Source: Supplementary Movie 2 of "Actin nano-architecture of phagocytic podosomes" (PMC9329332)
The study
The authors use super-resolution microscopy to examine podosomes, actin-rich adhesion structures, in macrophages. In their "frustrated phagocytosis" model, cells meet IgG antibody stamped onto a glass coverslip, typically as disks 3-3.5 µm wide, and try to engulf it but cannot because it stays attached.

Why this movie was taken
It is part of the basic description of actin behaviour over time in this model. A live RAW 264.7 mouse macrophage expresses FTractin-EGFP, which marks F-actin. Imaging is by TIRF-SIM, which shows only the layer close to the coverslip. There is one panel, a small field in a single channel, displayed in inverted grey so that darker means more F-actin; the IgG is not shown. Frames are 5 s apart; the printed clock runs from 00:00 to 11:40 (min:s), although the written caption gives a duration of 4 min 40 s. Scale bar 2 µm. No drug or mutation is mentioned.

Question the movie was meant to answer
How does F-actin near the coverslip change in arrangement and intensity over time during frustrated phagocytosis, and how do individual actin structures behave?

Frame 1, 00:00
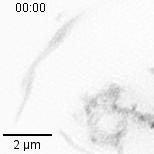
A macrophage reads IgG through Fcγ receptors. In other work, clustering these receptors triggers Syk and PI3K signalling, Rho-family GTPases and Arp2/3-driven branching of actin, which pushes a membrane cup around the target. Formins and myosin II add linear filaments and tension. Here the IgG is fixed to the glass, so the cup cannot close, and macrophages in this model build podosomes instead: protrusive actin cores, typically ringed by adhesion proteins and linked by contractile filaments. FTractin-EGFP reports F-actin within roughly 100–200 nm of the coverslip, so the movie tests how this ventral actin reorganises and how long individual structures last.

At the start, the cell has little F-actin at the glass, and it is unevenly organised. A lacy, irregular meshwork encloses an actin-poor centre about 1 µm across, and a knobbly strand of denser actin runs away from it. Smooth, faint arcs nearby look like bundled filaments or thin cell margins. The open loop could be an early phagocytic contact or a ventral actin ring unrelated to IgG; its hole is much smaller than a 3–3.5 µm disk, and the IgG is not shown. I see no clear array of compact podosome cores yet, and most of the field has almost no F-actin signal, through either sparse cortex or membrane lying above the TIRF layer.

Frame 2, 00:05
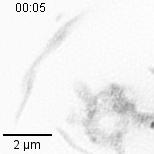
The macrophage remodels its ventral actin within a single 5 s interval, most strongly where the open loop meets the strand. A diffuse, dense F-actin patch, roughly 1 µm across, now occupies that junction in place of the thin link and small focus seen before. On the opposite shoulder of the loop, a faint, fuzzy tongue reaches about half a micrometre farther outward. Meanwhile the far rim thins and the actin-poor centre persists, perhaps slightly smaller.

Local gain beside local loss suggests fast filament turnover, probably Arp2/3-branched assembly balanced by disassembly. About 0.1 µm/s is plausible for polymerisation-driven extension, but actin-bearing membrane settling into the TIRF layer would look the same. The softer mesh may partly reflect actin moving during the SIM exposures.

The long smooth arc barely changes, which fits a steadier bundle or cell margin. The new patch lacks a compact core, so I would not call it a podosome.

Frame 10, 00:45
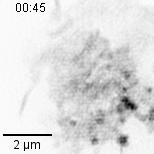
The macrophage is spreading a thin actin sheet across the glass while assembling compact actin foci behind its front. The sheet advances outward by roughly 3 µm in 35 s, close to 0.1 µm/s, which suits Arp2/3-driven, lamellipodium-like protrusion along an adhesive surface, perhaps guided by Fcγ receptors binding IgG. Ventral membrane settling into the TIRF layer could contribute. A denser, streaky mesh follows the faint leading zone, suggesting that filaments accumulate after first contact.

The mesh fills the old loop's centre, so that loop was transient rather than a stable ring. The outer arc holds until the sheet reaches it, then fades and fragments; its filaments may disassemble or join the sheet, so my "steadier bundle" reading held only briefly.

At the former loop–strand junction, F-actin condenses into a cluster that strengthens by 00:30 and then stays nearly in place. A separate focus below it also becomes compact. Both are candidate podosome precursors, since their cores stay put while the surrounding mesh remodels, but they need to last longer to be convincing.

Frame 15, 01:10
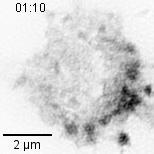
The macrophage shifts from spreading to building: its denser actin mesh stops widening at roughly 5 µm across, and F-actin concentrates into foci along one side. The mesh expands mainly until about 01:00–01:05. The fainter sheet ahead of it has by then run past the edge of the field, so whether the true leading edge stalls is not shown. Meanwhile the central mesh thins, as in a phagocytic cup, where actin typically clears from the base and persists at the rim. Net disassembly could free actin for the foci, although cortex lifting out of the TIRF layer would also dim the centre.

The foci thicken and form an arc whose curvature suggests a circle 3.5–4 µm across, close to an IgG disk, so receptor signalling at its edge probably places them. The opposite side remains faint mesh; perhaps it was contacted later. The main cluster doubles to about 1 µm and resolves into several small cores, joined from 01:05 by a streak resembling a contractile link. Having lasted at least 40 s in place, these foci make better podosome candidates, though adhesion rings are unlabelled.

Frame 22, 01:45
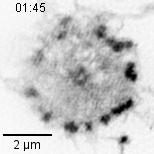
The macrophage closes its one-sided arc into a ring of compact F-actin foci, the arrangement expected when podosomes assemble around an IgG disk it cannot lift. Until 01:40 the change is gradual. Central actin clears to a hole nearly 2 µm wide, the far margin sharpens into a thin rim, and the dense cores hold their places, while one small outlying focus disappears by about 01:30.

At 01:45 roughly ten foci, mostly 0.3–0.5 µm wide, mark a circle about 4 µm across, including the previously faint side. The broad main cluster has given way to a narrow bar and a gap, and mesh with a small rosette refills the centre. So much change in one nominal 5 s step suggests a recording gap, so I cannot give its speed or trace every focus.

Probably Arp2/3 assembly concentrates at receptor-rich edge sites while intervening filaments disassemble or are pulled into the cores. The returning central actin shows that clearance was reversible, or that the ventral membrane settled back onto the glass.

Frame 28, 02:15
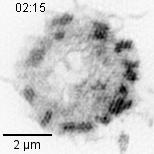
The macrophage now maintains its podosome-like ring while dismantling the actin inside it. Most rim foci hold their positions for these 30 s as the mesh around them changes, strengthening the podosome reading. By contrast, the central rosette breaks into two or three specks by 01:50, and these shrink and are almost gone by about 02:10. Without edge contact or adhesion, such a cluster probably loses Arp2/3 assembly and depolymerises, leaving an irregular actin-poor area roughly 1.5 µm across; membrane lifting could add to the dimming.

The ring also gains material. A new focus about 0.35 µm wide appears in a gap at 02:05 and persists, while two neighbouring foci broaden into a bar just over 1 µm long by 02:10. The clearing mesh could supply actin, but the frames cannot trace it. Mesh remains denser beside the strongest foci, so clearance is asymmetric. The outlying focus beyond the ring fades from 02:05.

Parallel stripes within the foci are probably SIM reconstruction artefacts, not filaments.

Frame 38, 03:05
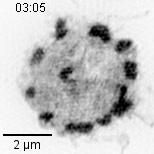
The macrophage matures its podosome ring: cores that have held their positions since 01:45, some 80 s, gain F-actin and become compact and well separated. The diffuse patch on the weaker side condenses into a focus by about 02:40, and the neighbouring pair realigns and nearly merges by 03:05. Foci darken more than the mesh between them, suggesting local Arp2/3 assembly outpacing disassembly, perhaps with actomyosin drawing filaments inward. The ring stays about 4 µm across, so its placement is probably fixed by the IgG edge, whereas the outlying focus fades almost completely.

Inside, mesh refills the actin-poor area by about 02:40, through new polymerisation or cortex settling into the TIRF layer. A faint central smear at 02:40 disperses; weak specks reappear by 02:55 and form a dense focus roughly 0.5 µm wide by 03:05. This weakens my earlier suggestion that lacking edge contact disfavours cores: the interior can nucleate them, though this one's persistence is untested.

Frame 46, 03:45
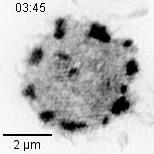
The macrophage sustains podosome-like cores at the ring, and one smaller core survives inside it. The rim sites have now lasted about two minutes since 01:45. The interior focus is strong at 03:10, shrinks to about 0.2 µm by 03:25–03:30, then regrows slightly to nearly 0.3 µm by 03:45 while drifting about 0.4 µm across the base. The interior can therefore both nucleate and hold a core, but this one is small and mobile, as expected if it is less firmly anchored or less strongly fed by Fcγ receptor signalling than rim cores. A second, fainter interior focus forms beside it at 03:40.

The rim cores diverge. Several become denser, some reaching the darkest level the display can show, while one neighbour shrinks from about 0.6 to 0.35 µm. The large cluster sheds its links, leaving a small core on each side, one separating by 03:20 and the other by 03:40. Neighbours may compete for actin or Arp2/3, or tension may sever the bridges.

Mesh also fills the last actin-poor area by about 03:25, so the base is not clearing as in a classic phagocytic cup.

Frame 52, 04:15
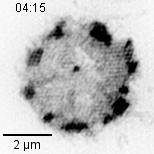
The macrophage now concentrates actin on one side of its podosome ring. There, F-actin fills the gap between two neighbouring rim cores from about 04:00, making a nearly continuous band about 1.4 µm long, and the small core that separated from the large cluster at 03:40 joins it again by 04:05–04:15. Separation was therefore reversible, which argues against permanent severing and suggests that bridges between cores assemble and disassemble continually. On the opposite side, cores keep their places but one shrinks from about 0.55 to 0.4 µm and the upper doublet loses its outer half, so site position is steadier than actin content.

The inner mesh thins near the centre from about 04:00 but stays dense beside the strong cores, perhaps because Fcγ receptor signalling or Arp2/3 activity is higher there; closer membrane contact would look similar. The fainter interior focus disperses by about 04:05. The older one compacts to roughly 0.25 µm and has now lasted about 75 s, drifting slowly throughout, unlike the rim cores. Interior assembly can thus be sustained for more than a minute without a fixed site.

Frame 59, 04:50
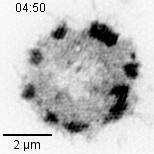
The macrophage redistributes actin among neighbouring podosome-like cores while the ring itself stays in place. Next to the large cluster, a diffuse F-actin patch gathers on the inner side of the small core at 04:20-04:25. By 04:40 it has consolidated and fused the two into one hooked band over 1 µm long. This growth from the mesh side suggests that local Arp2/3 assembly, or capture of mesh filaments, feeds the cores, although the frames cannot separate the two.

The adjoining 1.4 µm band does the reverse. Its outer part shrinks to a speck by 04:40 as the surviving core broadens from about 0.4 to 0.6 µm, while the cluster beyond thickens toward the vacated gap. Actin may pass between neighbours, through a shared monomer pool or contractile links.

The interior focus fades from 04:30 and is barely visible by 04:50, about 110 s after it condensed and some 0.6 µm from where it began. It outlasted the other interior foci so far, yet still dispersed while the rim cores stayed. The central mesh thins too, through disassembly or membrane lifting out of the TIRF layer.

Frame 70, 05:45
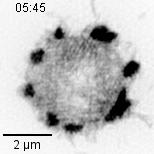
The macrophage consolidates its ring into fewer, more compact podosome-like cores joined by a margin that now seems to be under tension. The hooked band loses its inner arm and becomes a wedge about 1.5 µm long by 05:35, while the speck beside the next core disappears. The other large cluster, at the top of the ring, becomes notched at 05:25 and contracts slightly.

From about 05:05 to 05:45, the mesh margin between that top cluster and the core to its right withdraws inward by about 0.6 µm, leaving a concave edge between cores that stay put; a thin veil of actin lingers in the pocket for part of this time. On the cluster's other side the margin dips by only about 0.2 µm after 05:30. Actomyosin tension between anchored sites would produce this shape, but myosin is unlabelled, and local disassembly or membrane lifting could too.

The weaker side recovers: several cores pale or thin until about 05:10-05:20 become compact and dense by 05:45. Because they strengthen together, a trade between neighbours cannot be the whole explanation; shared signalling or local Arp2/3 activity may vary over time. The last specks left by the interior cores vanish by 05:10, and a more even mesh partly refills the centre without forming a lasting core.

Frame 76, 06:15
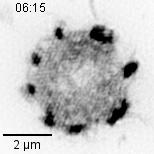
The macrophage holds its eight-site podosome-like ring in place while trimming and reshaping the actin at those sites. The wedge loses its outer corner and inner tip and becomes a narrower band, shortening from about 1.5 to 1.2 µm along the ring. The large top cluster opens a gap on its outer side from about 06:05. Two weaker-side cores also shrink, from roughly 0.4–0.5 to 0.3–0.35 µm, so their shared recovery at 05:45 was short-lived. Disassembly probably exceeds Arp2/3-driven assembly at several cores, while the adhesions, though unlabelled, may preserve their positions.

The interior mesh does the opposite, partly filling the paler lower centre by about 06:00; released actin could supply it, but the membrane settling closer to the glass would look similar. A small interior speck near the top cluster disperses by about 06:05. The two margins beside that cluster now differ. The shallow dip on its weaker side moves back out by about 0.2 µm by 05:50, whereas the deep pocket on its other side stays withdrawn. Protrusion may therefore have regained one gap but not the other, so the balance with tension, or with local disassembly, is probably set locally.

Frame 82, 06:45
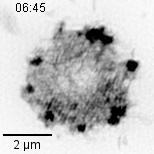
The macrophage loses a rim core for the first time since its eight-site ring settled, while actin builds up in the mesh on the opposite side. The margin below the core beside the large cluster draws in first, by about 0.3 µm from 06:15. The core itself shrinks from 06:25, and by 06:35–06:45 only a faint strand remains. Rim sites are therefore long-lived but not permanent, so I leaned too heavily on adhesions preserving them. Loss over about 15 s fits disassembly once Arp2/3 assembly falls, though membrane peeling off the glass would withdraw the margin and lift the core out of the TIRF layer too. The large cluster fills its outer gap by 06:20 and briefly sends an arm toward the failing core.

By 06:40 a thin, curved F-actin line lies inside the vacated site, running from the next core toward the large cluster. It may be a contractile link, but SIM striping there makes this tentative.

Opposite, the band shortens and thickens inward into a block, the bottom core shrinks from about 0.65 to 0.35 µm, and dense specks gather inside the rim from 06:35, probably through new local assembly.

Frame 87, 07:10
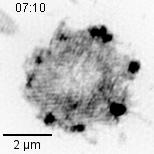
The macrophage polarises its ring further, compacting actin into strong podosome-like cores on one side as cores fade on the other. The block elongates by 06:55, sheds a lower tail, and by 07:10 is a single rounded core about 0.65 µm wide. A dense speck just inside it remains separate until about 07:00, is bridged to it at 07:05 and is then gone, while nearby mesh pales. This suggests that the core captures mesh actin, perhaps through actomyosin pull, although local assembly plus disassembly could look the same.

On the weaker side, one core dwindles by 06:55 and is replaced by a streak about 0.5 µm long along the margin; its neighbour halves to about 0.25 µm. Small specks reappear beside the vacated site at 07:10, a possible re-nucleation. The bottom core gains a lateral lobe from 07:05.

One interior speck persists for all 25 s, but without growing into a large core. The thin curved line I suggested was a link is no longer recognisable, so it was transient or a SIM artefact.

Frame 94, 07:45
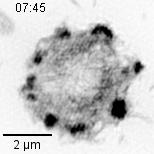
The macrophage partly reverses its ring's polarity, rebuilding podosome-like cores on the weaker side. The specks beside the vacated site gather into a focus roughly 0.5 µm wide by 07:35, supporting re-nucleation. The marginal streak thickens, and a separate focus appears beside it by 07:30 and persists. Fcγ receptor-rich edge sites probably retain the ability to recruit Arp2/3 after a core is lost, so the polarisation I described was temporary.

On the stronger side, the largest core holds its place and lengthens slightly to about 0.8 µm, while its upper neighbour narrows and shifts outward by nearly 0.2 µm. The margin between them becomes more concave, with a thin strand along it, consistent with actomyosin tension between adhesions, though local disassembly or membrane lifting remains possible. The bottom core spreads into a bar about 0.8 µm long from 07:20.

Inside, the speck fades by 07:40 and the surrounding mesh pales, again showing poorer core survival away from the rim.

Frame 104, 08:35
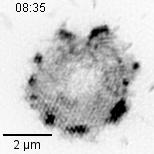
The macrophage redistributes actin along its rim, adding to the strong side while several other cores shrink. The largest podosome-like core stays compact until about 08:10, then stretches along the ring to about 1.1 µm by 08:35, whereas its upper neighbour shrinks from about 0.45 to 0.25 µm. Between them, mesh fills the paler pocket behind the concave margin from about 08:00, and a focus appears there at 08:20, briefly lengthens, and compacts to about 0.2 µm. Edge sites between existing cores can therefore nucleate actin, probably through local Arp2/3 assembly, although only 15 s of persistence is shown.

The margins beside the arched top core move in opposite directions. On its right, the deep pocket that had stayed withdrawn refills: a thin strand bridges it at about 08:00, and mesh follows, carrying the edge out by about 0.3 µm by 08:30–08:35. On its left, the shallow dip between the two top cores deepens by only about 0.1 µm as the arched core becomes a slanted band, mainly after 08:25. Protrusion thus probably outweighs tension or disassembly in one gap while the neighbouring gap still retracts.

The weaker-side cores keep their places but mostly lose actin, so their rebuilding has stalled. Mesh spreads inward, confining the pale centre to roughly 1.2 µm.

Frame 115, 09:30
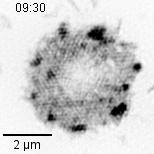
The macrophage now lets its cell margin flow outward between podosome-like cores as most cores lose actin. Mesh refills the notch between the two top cores, visibly from 08:45 and almost level with them by 09:30. Between the upper strong core and its right-hand neighbour, the sheet that had begun to refill the pocket bulges out by a further 0.25 µm by about 09:05. The retraction was therefore reversible, as expected if branched-actin protrusion now outweighs tension, though membrane settling onto the glass could look similar.

The upper core condenses from a slanted band into a block about 0.7 µm wide by 09:10, then grows a ragged tail. The largest core shortens from about 1.1 to 0.75 µm, the bottom bar and its left neighbour shrink, and one left-hand core disappears around 09:10. Losses now reach both sides, so the ring's polarity is weakening.

Inside the left rim, a focus emerges by 09:20 and persists to 09:30, again showing that nucleation is possible off the edge. The young core above the largest one slides nearly 0.2 µm toward it and, against the general loss, enlarges from about 0.25 to 0.35 µm. Not every site is firmly anchored, and mobility does not stop a core from growing.

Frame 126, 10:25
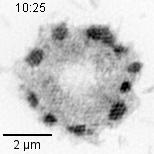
The macrophage rebuilds its ring into ten fairly evenly spaced podosome-like cores, so the widespread actin loss at 09:30 was temporary. On the left, the upper core broadens and pales by 10:00, then becomes denser, reaching about 0.65 µm, while the lower one also enlarges. The young core above the largest one lengthens to about 0.6 µm by 10:00, becoming a full member of the ring. The upper-right core absorbs its ragged tail and stretches to about 1.1 µm. Between it and the right-hand core, a focus appears by about 09:40, strengthens by 10:00-10:05 and persists roughly 0.5 µm behind the edge of the new sheet. The sheet probably contacted the glass first, then local Fcγ receptor signalling and Arp2/3 assembly built a core.

Faint actin sheets also spread 0.4-0.5 µm beyond the ring on the left and, from about 10:15, beside the largest core, suggesting continued protrusion past anchored sites, though membrane settling could contribute.

Interior foci do the reverse: the one inside the left rim weakens by 10:00 and blurs into mesh by 10:05, after about 45 s. The actin-poor centre stays near 1.5 µm, so durable assembly again favours the rim.

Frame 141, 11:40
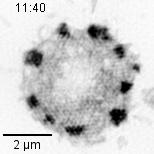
The macrophage holds all ten podosome-like cores for 75 s, condensing the strong-side cores while the margin between sites retreats. The new upper-right core is compact by 10:40 and persists, showing that late edge nucleation can yield a lasting core. The largest core elongates until about 11:00, then gathers into a dense wedge about 0.7 µm wide, with its centre roughly 0.2 µm farther along the ring. Its right-hand neighbour and the bottom bar also densify. Others lose actin: the far-right core halves by 10:50, and the bottom-left one shrinks after 11:30.

The extra sheets were short-lived. Left and beside the largest core they withdraw, leaving thin actin arcs between cores, and the top margin becomes concave again. Tension between adhesions probably competes with branched-actin protrusion, though local disassembly or membrane lifting could contribute.

The central mesh partly fills around 11:00-11:15, then thins, without producing a core. From 01:45 to the end, the ring stays about 4 µm across while its actin keeps remodelling, as expected if the unseen IgG edge sets its position and continuous assembly and disassembly set each core's content.

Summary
A macrophage binds IgG through Fcγ receptors. In other work, these trigger Arp2/3-driven actin assembly and cup formation. Here the target is fixed to glass, and the cell builds podosome-like F-actin cores instead. At 00:00 it has only a lacy loop and strand. By 00:45 it spreads an actin sheet at roughly 0.1 µm/s, and by 01:10 foci condense along one arc. From 01:45 cores form a ring about 4 µm across. In other RAW 264.7 cells, podosomes form just outside 3.5 µm IgG disks (PMC9560619), so the size fits cores around a disk's edge. The ring then keeps its size while its actin remodels: cores merge and split (04:05–04:50), one disappears (06:35–06:45), a focus re-forms there (07:35), most shrink (09:30), and ten are present from 10:25 to 11:40. Margins between cores retreat and advance, each on its own schedule. Interior mesh fluctuates, and its foci are small and temporary. Continuous assembly and disassembly appear to maintain a stable pattern from changing parts. Actomyosin may shape it but is probably not required, because rosettes still form when Rho kinase is inhibited and myosin II filaments are lost (PMC9560619).

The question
The movie answers this partly. F-actin near the glass clearly changes from irregular mesh (00:00) to a spreading sheet (00:45), then to a ring of dense cores around a paler, mesh-filled interior (02:15 to 11:40). Individual cores mostly keep their positions for minutes, but gain, lose, merge and split actin within tens of seconds. Most interior foci last about a minute or less; one lasts about 110 s while drifting some 0.6 µm. The abrupt change at 01:45 suggests a recording gap, so ring completion is not resolved. The caption's 4 min 40 s fits 141 frames only at 2 s spacing, the interval given for the study's other live TIRF-SIM movies. The clock may therefore run 2.5-fold slow: the sheet would advance at about 0.25 µm/s and the longest interior core would last about 45 s. The densest cores reach the darkest display level, so their further gains are hidden. One cell, without IgG or adhesion markers, cannot establish edge placement or podosome identity.

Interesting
First, a lost rim core is followed by a new focus at the same site (06:45 to 07:35). The site may retain receptor signalling or adhesion proteins. I am moderately sure of the event, but not of its cause. The margin beside the core withdrew before it faded, so membrane may have lifted off and resettled. Imaging vinculin or Syk and a membrane marker alongside F-actin would test this.

Second, the margin beside the top cluster withdraws by about 0.6 µm (05:05 to 05:45) while the cores largely stay put, remains concave for about two minutes, then flows out again (08:00 to 09:05). Tension and protrusion may compete. The shape change is clear, its mechanism uncertain. In another cell of this study, imaged by 3D-SIM, myosin II lies mainly in a ring about 1 µm inside the cores, with no similar band along the outer margin, so local disassembly or membrane lifting is at least as plausible. Myosin II imaging, with blebbistatin or laser cutting of a margin, would test it.

Third, interior foci form but do not last (03:00–04:50, 09:20–10:05), and the longest-lived one wanders, whereas most rim cores persist in place. Edge geometry or stronger signalling may stabilise cores. One published model gives a basis: negative feedback on GTPase activity is high over the IgG and low relative to positive feedback near its edge (PMC9560619). I am fairly sure of the difference in this cell. Varying IgG disk size and density, with receptors, Cdc42 and IgG labelled, would separate these possibilities.

